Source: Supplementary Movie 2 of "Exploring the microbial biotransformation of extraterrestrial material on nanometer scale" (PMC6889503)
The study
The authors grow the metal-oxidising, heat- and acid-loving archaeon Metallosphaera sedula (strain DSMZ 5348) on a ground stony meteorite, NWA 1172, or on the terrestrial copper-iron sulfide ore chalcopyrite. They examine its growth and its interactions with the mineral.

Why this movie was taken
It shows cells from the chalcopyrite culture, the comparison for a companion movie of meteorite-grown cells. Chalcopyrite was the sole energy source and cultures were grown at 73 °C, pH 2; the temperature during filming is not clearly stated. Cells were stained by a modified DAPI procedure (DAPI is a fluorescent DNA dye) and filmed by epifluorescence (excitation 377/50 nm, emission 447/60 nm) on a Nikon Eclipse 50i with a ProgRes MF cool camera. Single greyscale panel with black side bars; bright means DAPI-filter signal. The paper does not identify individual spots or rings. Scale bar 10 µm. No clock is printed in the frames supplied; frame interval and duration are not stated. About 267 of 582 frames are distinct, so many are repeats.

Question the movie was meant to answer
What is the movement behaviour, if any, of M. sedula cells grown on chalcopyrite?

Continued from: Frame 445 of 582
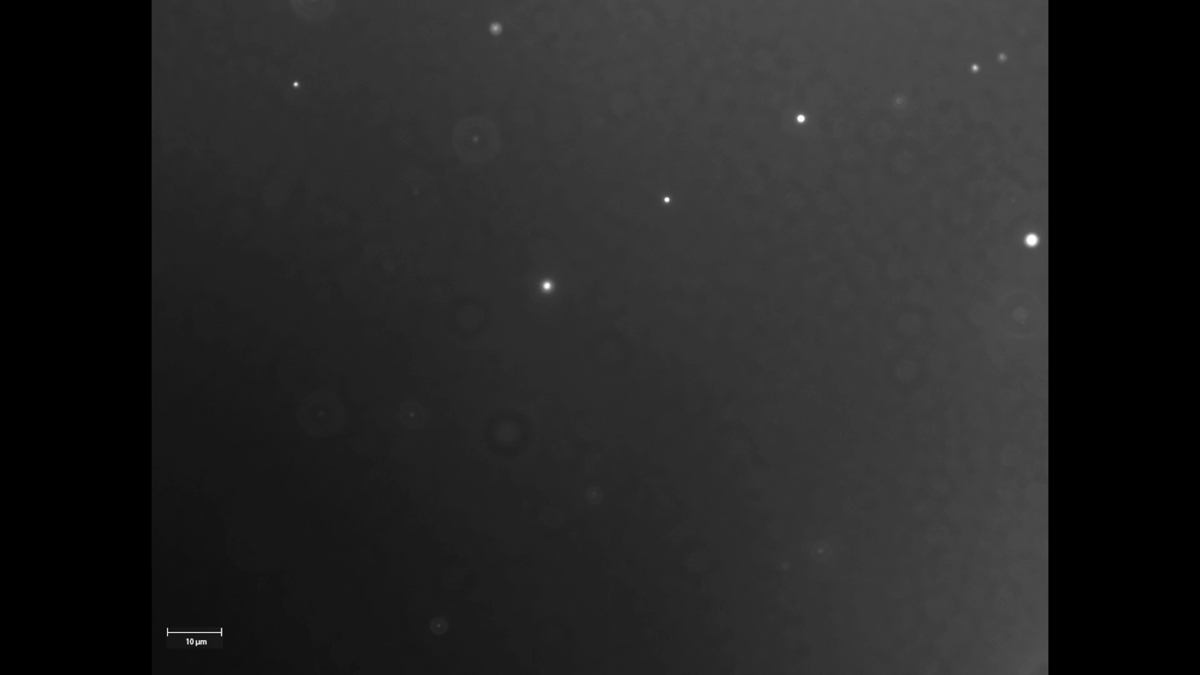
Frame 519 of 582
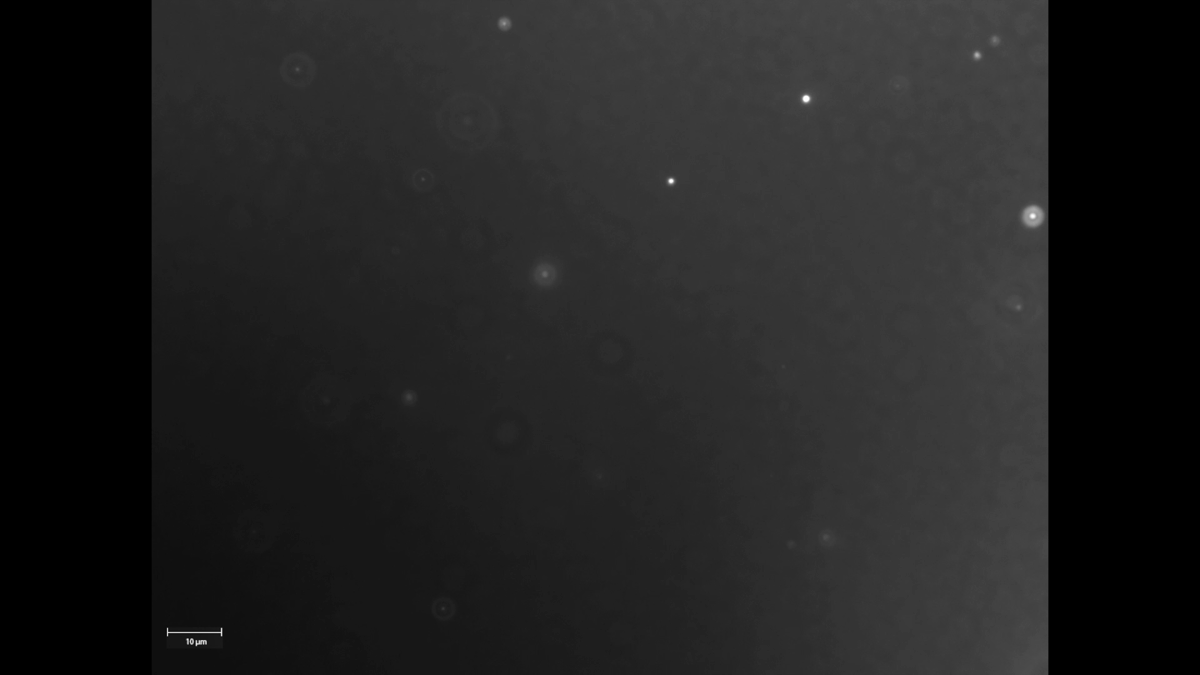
The probable *M. sedula* cells keep riding the shared upward drift, most shifting 2 to 4.5 µm at about the earlier pace. The brightest body, near the right edge, moves furthest, but it leads its sharp neighbours by only about 1 µm and in the same direction, so archaellar swimming is not needed.

That bright body stays compact, then opens abruptly into a ring around a central point. As it travels with the suspension and defocuses like the smaller bodies, it is unlikely to be glare, though DAPI cannot tell a large cell from a clump. The upper-left cell also opens into a ring, more gradually and earlier, and a mid-field cell blurs, while two others remain sharp and a ringed cell at lower left closes to a spot. These different timings and directions favour separate Brownian wandering in depth.

The loosened pair draws back from just over 5 to about 4 µm, so its earlier widening was reversible and was weaker evidence against a loose tether than I suggested; chance diffusion still suffices.

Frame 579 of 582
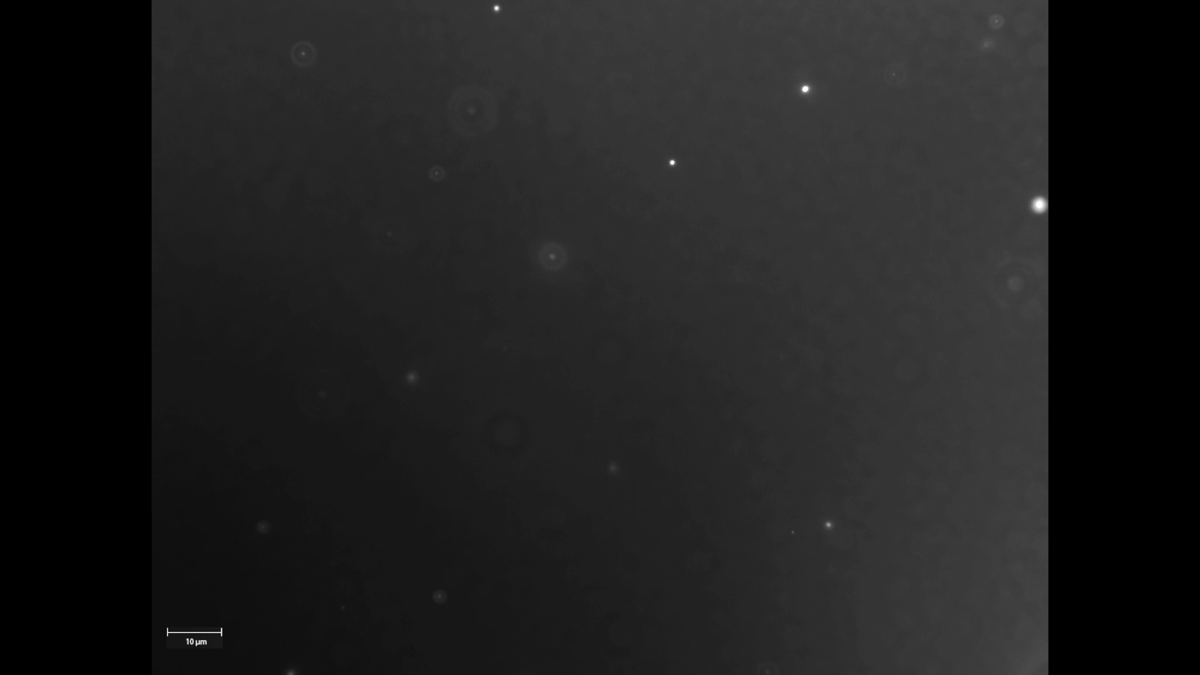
The probable *M. sedula* cells end the movie as they began, carried together with individual wandering but no sustained run. Most shift 2 to 4 µm upward, and a new body enters at the trailing lower edge. One small ringed cell at upper left moves mainly sideways, by about 2.5 µm, still within the range of earlier random departures.

Reversals in depth continue: the brightest body closes from its ring into a compact spot, then spreads slightly; the sharp mid-field cell blurs briefly and recovers; and a faint lower cell sharpens to a point, then softens. In the loosened pair, one cell opens into a ring early, closes almost to a spot midway and rings again, while its partner stays sharp until it blurs late. They turn about each other yet remain 4 to 5 µm apart, leaving shared flow or a loose link possible.

Flow or stage drift plus Brownian motion therefore suffices. This does not show that the cells lack archaella: staining, or filming well below 73 °C if that occurred, could suppress their swimming.

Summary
*Metallosphaera sedula* powers itself by oxidising minerals; in other work, electrons from iron and sulfur drive respiration and CO₂ fixation. Relatives swim with ATP-driven archaella and hold on with pili, and *M. sedula* has been described with pilus-like structures and wiggling along ore [PMC6614383]; DAPI reveals no filaments. Here the DAPI-stained bodies, probably mostly cells, stay sparse and suspended, with no obvious mineral grain, so wiggling on ore could not be seen. Bodies followed from frame 1 to 579 are carried roughly 23–30 µm together, diagonally at first and then mainly upward after about frame 183. Fixed optical marks stay put, so flow or stage drift fits best. On this drift, individual paths wander by about 1–2 µm per interval. Cells also move separately in depth: around frames 257–331 two neighbours swap focus, and by frame 439 two ringed mid-field bodies have become sharp points, one of which is ringed again at 579. Ring sizes of different bodies change almost independently, as they should for unattached Brownian cocci and not for a shared focus shift. The diffuse background glow falls by about half, probably through bleaching, so slow dimming is not evidence of death. I saw no division, lasting attachment or death, and DAPI cannot establish viability.

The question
The movie answers this partly. The chalcopyrite-grown cells show shared passive drift plus individual wandering, and no fast directed swimming. With the drift removed, mean squared displacement grows nearly in proportion to elapsed frames (exponent about 0.9; 1 is diffusion, 2 a straight run). That scaling alone is not decisive, since pilus-driven twitching of glass-attached *Sulfolobus acidocaldarius* at 75 °C also looks like a random walk [PMC11178785]; the independent focus changes are what favour free cells. Weak swimming cannot be excluded, because no clock allows speeds or diffusion coefficients to be calculated and repeated frames complicate step analysis. Nor does the movie show that cells lack archaella: staining or cooling could have stopped them. In the companion movie, meteorite-grown cells also show shared drift, which slows and turns, and near-diffusive scatter (exponent about 0.96), roughly twice as large per frame. Without frame intervals or matched cell sizes, that difference cannot be called motility.

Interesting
First, one compact body leads its neighbours almost steadily by nearly 4 µm between frames 1 and 75, then leaves focus, and its lead is no longer steady. Similarly sharp bodies do not share the lead, so depth-dependent flow is a weak explanation. The excess is fairly certain; swimming as its cause is low confidence, since a rare excursion of a small body could do it. Another faint, lower-middle body gains about 6 µm sideways by frame 579, but simulated diffusion of as many tracks gives an equally large extreme in roughly a fifth of trials. Timed 3D tracking at 73 °C, with killed cells and inert beads, would test both.

Second, the upper-right neighbours stay about 3–6 µm apart throughout while changing focus separately. Their relative wandering is ordinary for two unlinked bodies here, so shared drift and slow diffusion suffice; a loose pilus or matrix link is possible but unsupported. Pili imaged by electron microscopy, or pilus mutants, would test it.

Third, bodies differ greatly in brightness and apparent size, even in focus. Clumps, differing DNA content, dyed mineral or small vesicles could contribute, as could true cell size: with yeast extract plus soluble iron, *M. sedula* forms cells of about 0.6 and 1.35 µm [PMC12101473]. The variation is fairly certain, its cause unknown. DNase-treated controls, archaeal FISH and correlative electron microscopy could separate them.

